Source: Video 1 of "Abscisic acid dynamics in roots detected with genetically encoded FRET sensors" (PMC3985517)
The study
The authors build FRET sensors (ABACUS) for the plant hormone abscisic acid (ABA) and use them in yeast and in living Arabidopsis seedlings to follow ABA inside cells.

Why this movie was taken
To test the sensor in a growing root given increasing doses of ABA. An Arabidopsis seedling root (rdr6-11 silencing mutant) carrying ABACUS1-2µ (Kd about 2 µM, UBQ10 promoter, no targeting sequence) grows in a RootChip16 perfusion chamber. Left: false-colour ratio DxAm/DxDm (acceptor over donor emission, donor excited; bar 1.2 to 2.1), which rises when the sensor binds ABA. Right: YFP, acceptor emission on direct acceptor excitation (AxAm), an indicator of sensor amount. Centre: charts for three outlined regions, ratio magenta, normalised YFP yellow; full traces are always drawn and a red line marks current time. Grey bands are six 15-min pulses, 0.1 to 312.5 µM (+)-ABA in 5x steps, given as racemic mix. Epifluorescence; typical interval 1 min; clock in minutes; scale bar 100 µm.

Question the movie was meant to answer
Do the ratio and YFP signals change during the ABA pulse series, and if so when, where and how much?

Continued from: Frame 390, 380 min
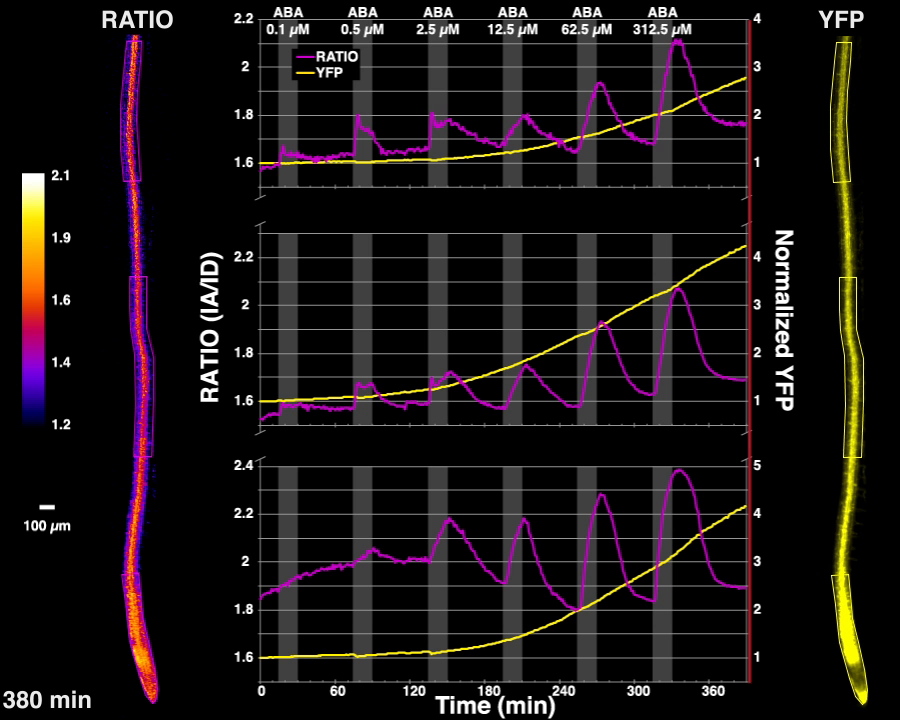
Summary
Root cells import ABA, the cytosolic sensor binds it, and removal by metabolism or export lets the sensor reset. On chart time, the ratio scarcely responds to 0.1 µM (15–30 min), when the tip's slow climb looks independent of the pulse. Reversible responses become visible from 0.5 µM (75–90 min) and clear from 2.5 µM (135–150 min). Peaks come near or a few minutes after the end of most pulses, so internal ABA, the sensor or chamber washout lags supply. In the fifth pulse the root cap loads 2 to 3 min before the tissue behind it.

The tip average reaches 2.18 after both 2.5 and 12.5 µM, then falls to 1.80 by about 255 min, below its starting 1.86. The ratio image qualifies this: every tip zone peaks higher at 12.5 µM, and none falls clearly below its own start. Sensor accumulating in low-ratio proximal tissue may therefore create both the ceiling and the undershoot. Higher doses drive the tip to 2.28 and 2.38 (about 275 and 335 min), so the earlier ceiling was not saturation. Most of the gain is lost within 30–40 min of each of these peaks. Meanwhile YFP rises through loading and clearance alike, so sensor accumulation is separable from ABA binding.

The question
Yes, both signals change. The ratio rises reversibly in all three regions. From before pulse six to its peak, the tip goes from 1.84 to 2.38, the middle from 1.63 to 2.07 and the oldest from 1.68 to 2.11. YFP rises progressively, mostly after about 135 min, to roughly 4.2-fold at the tip and in the middle and 2.8-fold in the oldest region.

Frames at 0, 110, 210, 320 and 380 min, with the traces, answer when, where and how much clearly. They answer why only partly: with one root, ascending doses and no mock pulses, solution-switch effects, induced clearance and ABA's role in the YFP rise stay unresolved.

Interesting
1. The tip's half-fall shortens from about 19 min after 2.5 µM to 13 min after 12.5 µM, but the middle and oldest regions do not speed up (about 14, then 16 to 17 min). ABA may induce catabolism in the tip, as it induces ABA 8'-hydroxylase genes in rice (PMC4563555), or uneven sensor gain may distort the average. Confidence in induced clearance is low. Score zones separately, and repeat one dose in wild type and cyp707a mutants, with cycloheximide and a non-binding sensor.

2. Sensor brightens strongly behind the apex, while a band nearer the tip, probably meristem, hardly changes until about 240 min and stays dimmer. Cells behind it may make or stabilise more sensor, perhaps because ABA occupies it, or dividing cells may dilute it. The pattern is clear; its cause is uncertain. Compare mock perfusion, sensor mRNA, protein turnover and a non-binding sensor.

3. The apex advances only about 70 to 85 µm in 6.5 h relative to fixed older tissue, roughly 10 µm per hour, against about 100 µm per hour for wild-type roots on a microscope (PMC10671601). It was already slow before strong ABA exposure, so the chamber, imaging or this line's own state probably restrained elongation. Confidence is high for slow growth, low for its cause. Compare mock- and ABA-treated roots in the same chamber.

